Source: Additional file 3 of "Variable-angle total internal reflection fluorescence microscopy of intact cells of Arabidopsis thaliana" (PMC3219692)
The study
The authors examine the optics of light passing through the cell wall of intact plant cells and film GFP-tagged membrane-associated proteins in living Arabidopsis seedlings at different laser incidence angles.

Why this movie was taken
It is the recording of PHOT1-GFP made with the TIRFM setting; a companion movie shows the same protein at a sub-critical angle (VAEM). PHOT1 is a membrane-associated blue-light receptor; here PHOT1-GFP is expressed from a PHOT1 promoter in the phot1-5 mutant. The cells are hypocotyl epidermal cells of a 4-day-old seedling, gently pressed against the glass. Single grey-scale panel: bright signal is GFP fluorescence, excited by a 471 nm laser, through a 100x oil objective onto an EM-CCD camera. 300 images, exposure 100 ms, stated interval between images 50 ms (probably about 150 ms per frame, about 45 s in all); playback is given as 60 fps. 1 pixel = 0.16 µm. No clock or scale bar is printed.

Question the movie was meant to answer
How is the PHOT1-GFP signal distributed under this illumination, and how does it behave over time?

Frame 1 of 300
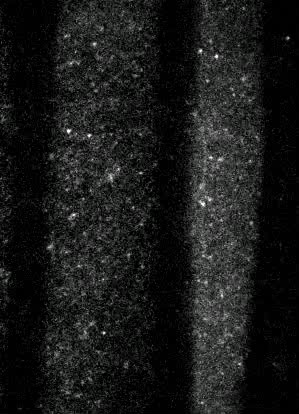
The plasma membrane of two neighbouring hypocotyl epidermal cells carries PHOT1-GFP at its outer face, with a sliver of a third cell beside them. PHOT1 has no membrane-spanning segment; it sits on the cytosolic side of the membrane. Its two flavin-binding LOV domains sense blue light and release a C-terminal kinase, which phosphorylates the receptor itself and, in seedlings, starts phototropic bending. In other work, blue light also changes PHOT1's mobility and moves part of it into the cytoplasm over minutes. The 471 nm laser that excites GFP should also activate PHOT1, so this is probably not a resting, dark-state receptor. The recording tests whether the receptor stays put, moves or disappears over roughly 45 s.

At this moment PHOT1 is spread across both cell faces as a faint, grainy layer, with scattered brighter foci, some single and some in pairs or small groups. The foci could be receptor clusters, membrane domains or vesicles near the membrane; one frame cannot separate these, and the finest grain is partly camera noise. The narrower cell has the more even, brighter layer, through either more receptor or closer contact with the glass. The dark bands between cells probably mark where the membrane curves down along the side walls, beyond the thin illuminated layer, rather than membrane lacking PHOT1.

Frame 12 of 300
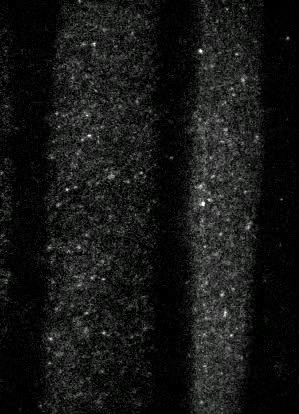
PHOT1 already loses signal from its membrane layer within about 1.6 s: the layer falls by roughly a sixth in the wider cell and a tenth in the narrower one. A smooth loss that starts with the light fits GFP bleaching, though early light-driven release would look similar. Over this layer the bright foci split into two kinds. Some hold their place, including one at the upper edge of the narrower cell, one halfway down it and a fuzzy group in the middle of the wider cell, so they are probably anchored to the membrane or wall. Others are short-lived: one of the wider cell's brightest foci is gone within about 0.3 s, and others last only a frame or two.

In the pair at the upper edge of the narrower cell, one focus stays bright for about 0.8 s, dips, recovers for a single frame and is dark by about 1.4 s, while its neighbour stays bright. Drift, refocusing or a laser change should affect both, so this loss is local. GFP blinking, a cluster dispersing, bleaching or a vesicle leaving the thin illuminated layer could explain it. New foci also appear, which bleaching alone cannot produce; vesicles carried past by streaming cytoplasm are a plausible source, but no continuous track is clear.

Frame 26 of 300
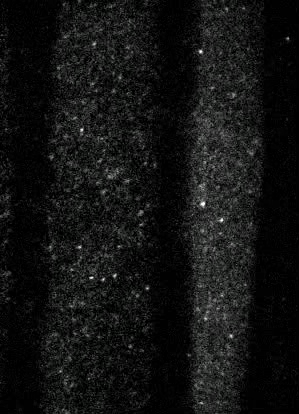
PHOT1 keeps renewing its short-lived foci over about 2 s while its anchored ones hold and the diffuse layer goes on fading, now to a little under three quarters of its starting level in both cells. The foci at the upper edge and midway down the narrower cell stay put, as does the fuzzy group in the wider cell. The partner beside the upper-edge focus, dark for about 2 s, lights up again at the same place near the end; a return this exact fits GFP blinking or receptors regathering better than one-way bleaching.

Several newer foci brighten in place. One in the narrower cell, just below the midway focus, switches on within about 0.3 s and then holds without shifting. In the lower half of the wider cell, a short row brightens at sites partly marked earlier. This weakens streaming as the source of these foci: local clustering, vesicles settling at the membrane or GFP blinking fit better.

Higher in the wider cell, a focus that had held steady since the start vanishes within a single frame while a spot beside it is bright. It looks like a jump, but that neighbour had already brightened about 1.5 s earlier, so two sites probably changed independently.

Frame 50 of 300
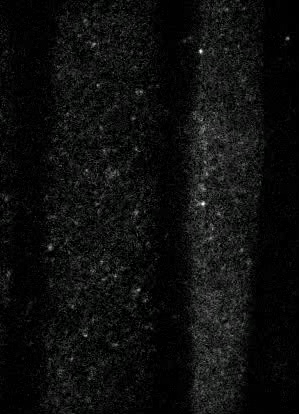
PHOT1 still sits in the membrane in two ways over these 3.6 s: a few long-lived foci hold their exact places while most others come and go. The foci at the upper edge and midway down the narrower cell persist, as does the dimmer fuzzy group in the wider cell. The spot below the midway focus stays lit for about 3 s in all, with one brief dip in brightness, then goes dark within a single frame. The upper-edge focus's returned partner also goes dark, after about 2 s. Abrupt endings suggest few GFP molecules bleaching or blinking, rather than a large cluster slowly dispersing; a vesicle leaving the illuminated layer could also end quickly.

Foci also appear in a loose lengthwise file above the midway focus. They may mark an underlying cytoskeletal track or wall feature, but nothing clearly travels along it. In the wider cell the short row is lost, while a focus near the flank facing the narrower cell lasts over a second.

The diffuse layer is now close to half its starting brightness in both cells, with the wider cell slightly ahead. Gradual bleaching is the simpler guess, but early light-driven release cannot be excluded.

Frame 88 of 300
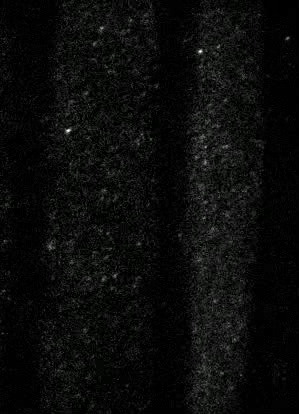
PHOT1 loses one of its long-lived foci and gains another over these 5.7 s, so even stable sites have finite lifetimes. The midway focus in the narrower cell stays bright for about 4.5 s, then drops without shifting within about 0.5 s and afterwards only flickers faintly. The upper-edge focus persists, so the loss is local. Bleaching of a few molecules, dispersal or endocytosis could each explain it. Clathrin heavy chain has been recovered with PHOT1 from seedlings (reported in PMC4071840), which makes clathrin-mediated internalisation possible, but no pit or inward movement is resolved here.

Along the outer flank of the wider cell, a bright focus appears within a single frame, at the place where a brief focus stood at the start of the movie, and holds for about 3 s to the end. Its sudden arrival without a visible track fits GFP switching on, a vesicle docking from the cytoplasm or receptors gathering locally; the reuse of the same spot favours a fixed site. A weaker site in the cell's lower half flickers but keeps its position, and a faint focus lights up in the dark band between the cells.

The diffuse layer is down to about two fifths of its start in both cells. This slow, shared decline fits bleaching, though some receptor release remains possible.

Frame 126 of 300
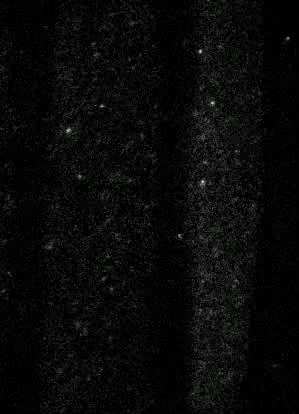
PHOT1 keeps gathering, or lighting up, at fixed sites along one flank of the narrower cell. One weak site stays in place for most of these 5.7 s. Below it, a second site slowly shows up and then becomes the cell's brightest focus, while a third flares, dims and returns about 2 s later at the same spot. Repeated use of set positions fits receptor clustering at membrane domains or GFP blinking better than passing vesicles.

The wider cell's flank focus has now lasted about 9 s, and the upper-edge focus also persists, though both look dimmer. Small foci also hold still in the dark band between the cells and beyond the narrower cell, where almost no layer is lit. The one in the dark band lit up only about 9–10 s into the movie, so constant wall autofluorescence explains it poorly and receptor at the curving cell edge is likelier. The one beyond the narrower cell has been lit from the start and could be wall autofluorescence, so longevity alone does not prove PHOT1 anchoring.

The diffuse layer fades further, to roughly a quarter to a third of its start, still most simply by bleaching.

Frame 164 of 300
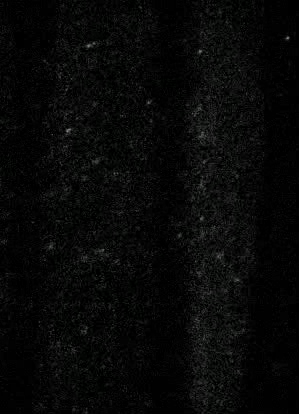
PHOT1 keeps switching between visible and dark states at fixed sites over these 5.7 s. The narrower cell's brightest focus blurs, partly recovers in place, then fades into the layer, while a weak site just above it flares late and dims again. The wider cell's flank focus, now almost 15 s old and down to about half its earlier brightness, goes dark for nearly 1 s and then returns at the same place just before this frame. Bleaching cannot reverse like this, and a new vesicle would have to dock at the same site, so GFP blinking or receptors regathering is likelier. Near the top of the wider cell, a second focus switches on about 0.8 µm from a site that was already faintly lit, giving an elongated double focus that is probably two adjacent clusters.

The spot beyond the narrower cell changes little while the diffuse layer keeps fading in both cells. That strengthens the wall-autofluorescence reading for that spot. The dark-band focus, by contrast, weakens and returns, so it may be PHOT1. Shared fading still points to bleaching.

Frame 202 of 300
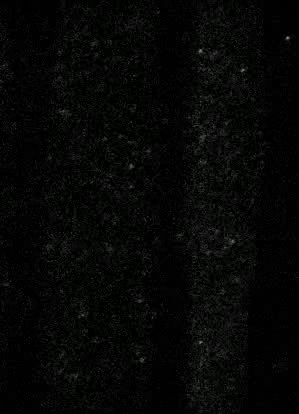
PHOT1 finally loses the wider cell's flank focus, nearly 16 s after it appeared. It is still visible for the first 0.9 s of this interval, goes out within a single frame, then stays dark for nearly 5 s to the end. Its earlier dip reversed within 1 s, so bleaching, dispersal or internalisation now fits better than a brief blink, though a longer dark state is possible. The double focus near the top of the same cell flares for about 0.6 s, brighter at its older half, and then shrinks to a faint trace at its site.

Other sites hold: the narrower cell's upper-edge focus stays lit at less than half its starting brightness, a weak site lower on its outer flank recurs in place, and one on the wider cell's outer flank lasts until it dims at the end.

Short-lived foci keep appearing as the layer fades, so some GFP remains unbleached. It could return from a dark state, arrive from deeper in the cell or cluster locally. The spot beyond the narrower cell hardly changes, which argues against laser loss and keeps bleaching the simplest cause of the fading.

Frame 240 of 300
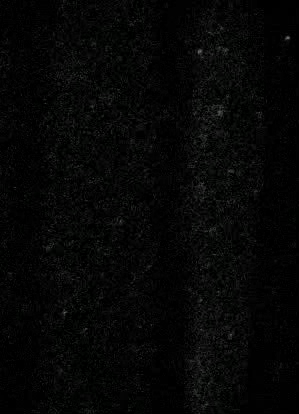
PHOT1 keeps using fixed sites on the membrane, and its foci there switch abruptly. Partway down the narrower cell, one site lights up about 0.9 s into this 5.7 s interval, holds for over 1 s, goes dark within a frame, flares again without shifting for about 0.6 s, then stays dark. GFP blinking in one or a few molecules probably explains these reversals best, though receptors could also be dispersing and regathering. The upper-edge focus, by contrast, only dips to about half its brightness for some 0.5 s, about 2 s in, and recovers; this is partial, as expected if several GFP molecules share the site. The spot beyond that cell stays lit, so a laser lapse is unlikely.

A site near the narrower cell's lower end holds still for nearly 5 s, then is gone within about 0.3 s, while one on the wider cell's outer flank, probably the one that dimmed earlier, recovers and weakens again. Bleaching, dispersal or internalisation could end such foci. The diffuse layers now change little, close to background in the wider cell and slightly fainter in the narrower one, again fitting bleaching that is nearly complete, with no sign of abrupt receptor release.

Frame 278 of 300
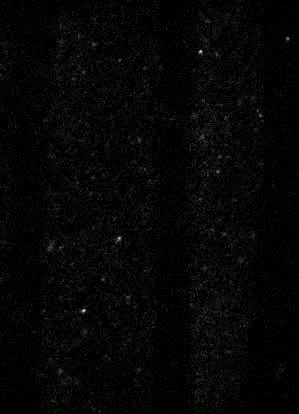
PHOT1 shows up as many more separate foci in the last 3 s of this interval, in both cells and within about 1 s of each other. The narrower cell's upper-edge focus, which had dimmed and spread about 2 s in, becomes sharper and twice as bright in place; the wider cell's outer-flank site and a site near its top brighten too, and clear foci become two to three times as numerous. The diffuse layer does not rise with them to match: it stays flat near background in the wider cell and sinks slightly in the narrower one. Such a simultaneous change need not be receptor clustering. The spot beyond the narrower cell keeps its total signal but also becomes slightly sharper, so a small improvement in focus or image coding probably contributes. The upper-edge focus gains more total signal than that alone explains, so GFP reactivation, clustering or membrane moving closer to the glass remain possible; its recovery cannot be taken as blinking at one site.

Lower on the narrower cell's outer flank, the recurrent site resolves into a close pair.

Two very bright foci appear in the wider cell within the last 0.5 s. Neither has a visible track, so GFP reactivation, local clustering or vesicle arrival all remain possible.

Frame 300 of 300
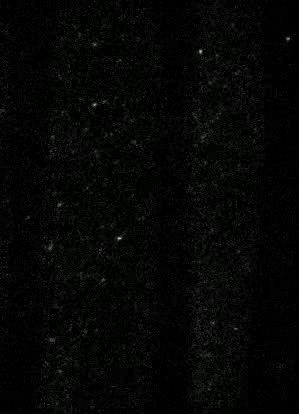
PHOT1 ends the recording still at the membrane, and one of its two newest bright foci in the wider cell switches off and on. That central focus holds for about 1.5 s, is dark for only about 0.3 s, then is back at the same place and stays to the end. The upper-edge focus and the spot beyond the narrower cell stay lit throughout, so the gap is local. GFP blinking fits this short gap best; receptors regathering or a second vesicle docking there would have to be very fast. The other new focus is gone within about 0.3 s, and another bright one flashes for two frames at the margin of the dark band, again without a track.

The wider cell's outer-flank site persists, while the narrower cell's flank pair fades. The greater number of small foci continues in both cells to the end, so it is not a passing flicker, although its cause is still unclear.

Over about 45 s, PHOT1 forms a fading layer, down to between a tenth and a fifth of its start, with fixed, intermittently visible sites. Bleaching probably dominates the fading; internalisation remains unproven.

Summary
PHOT1 is a blue-light receptor kinase held on the cytosolic side of the plasma membrane; light absorbed by its LOV domains releases the kinase that starts phototropic signalling. In other work, blue light makes dispersed PHOT1 pair up and cluster in sterol-rich membrane microdomains (PMC7242014). The 471 nm laser that excites GFP probably activates the receptor too. At the start, PHOT1-GFP forms a grainy layer with scattered foci at the outer faces of two epidermal cells. Within 1.6 s the foci divide into short-lived and lasting ones.

The layer fades from the first second, reaches half its brightness by about 7.5 s in the wider cell and 10 s in the narrower one, and levels off at 10–20% by the end, most simply through bleaching. Lasting foci also end: the narrower cell's midway focus drops at about 12 s, and a wider-cell flank focus, lit for nearly 16 s, is lost near 26 s, both within 0.5 s. Other sites switch off and return in place, starting with the upper-edge focus's partner, dark from about 1.4 s and lit again at about 3.5 s. Near 39 s foci in both cells become brighter and more numerous together while the layer does not, so a small focus or image-coding change probably contributes. No focus is followed along a track, and no internalisation step is resolved.

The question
The movie answers it partly. Frame 1 shows PHOT1-GFP clearly as a layer across the outer cell faces plus discrete foci, with dark bands where the membrane probably curves away. Frames 1, 50, 126, 240 and 300 show fixed sites in a fading layer; the intervals before frames 26, 164, 240 and 300 show reversible switching. Foci that last half a second or more stay within about 1.3 µm, so they change intensity rather than travel, but movement of dim or single receptors could be missed. The VAEM companion of PHOT1-GFP differs: a hazier signal that loses under a tenth over its 300 frames, with sparse puncta, at least one of which travels about 1.6 µm. It probably samples deeper cytoplasm as well as membrane.

The movie cannot separate bleaching from light-driven release, or clusters from docked vesicles. It also cannot prove that every spot is PHOT1 without a GFP-free control.

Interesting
1. PHOT1 seems to reuse membrane sites. The flank site bright in frame 1 is dark in frame 50 and bright in frame 126, to within about 0.1 µm; another, near the top of the wider cell, is marked in frames 1 and 300. This could mean stable domains that recapture receptor, or GFP blinking, which the one-frame switching favours. Confidence is high for reuse, low for cause. Test with a photostable tag, single-molecule tracking and blinking controls.

2. The upper-edge focus and the spot beyond the narrower cell outlast the layer. The spot keeps about nine tenths of its signal and the likelier wall signal is there; the upper-edge focus loses more than half, then partly recovers, as PHOT1-GFP might. Confidence is high for persistence, low for identity. Test with GFP-free seedlings, emission spectra and FRAP.

3. PHOT1's layer fades far more than the clathrin light chain in the companion TIRFM movie, which keeps about 70% of its signal. Clathrin may be replenished from the cytosol, PHOT1 may also leave the membrane, or laser doses may differ. Within this movie the wider, dimmer cell also fades faster. Confidence is high for the difference, low for cause. Test with background-corrected decays at several laser doses, a light-insensitive PHOT1-GFP and a membrane marker.

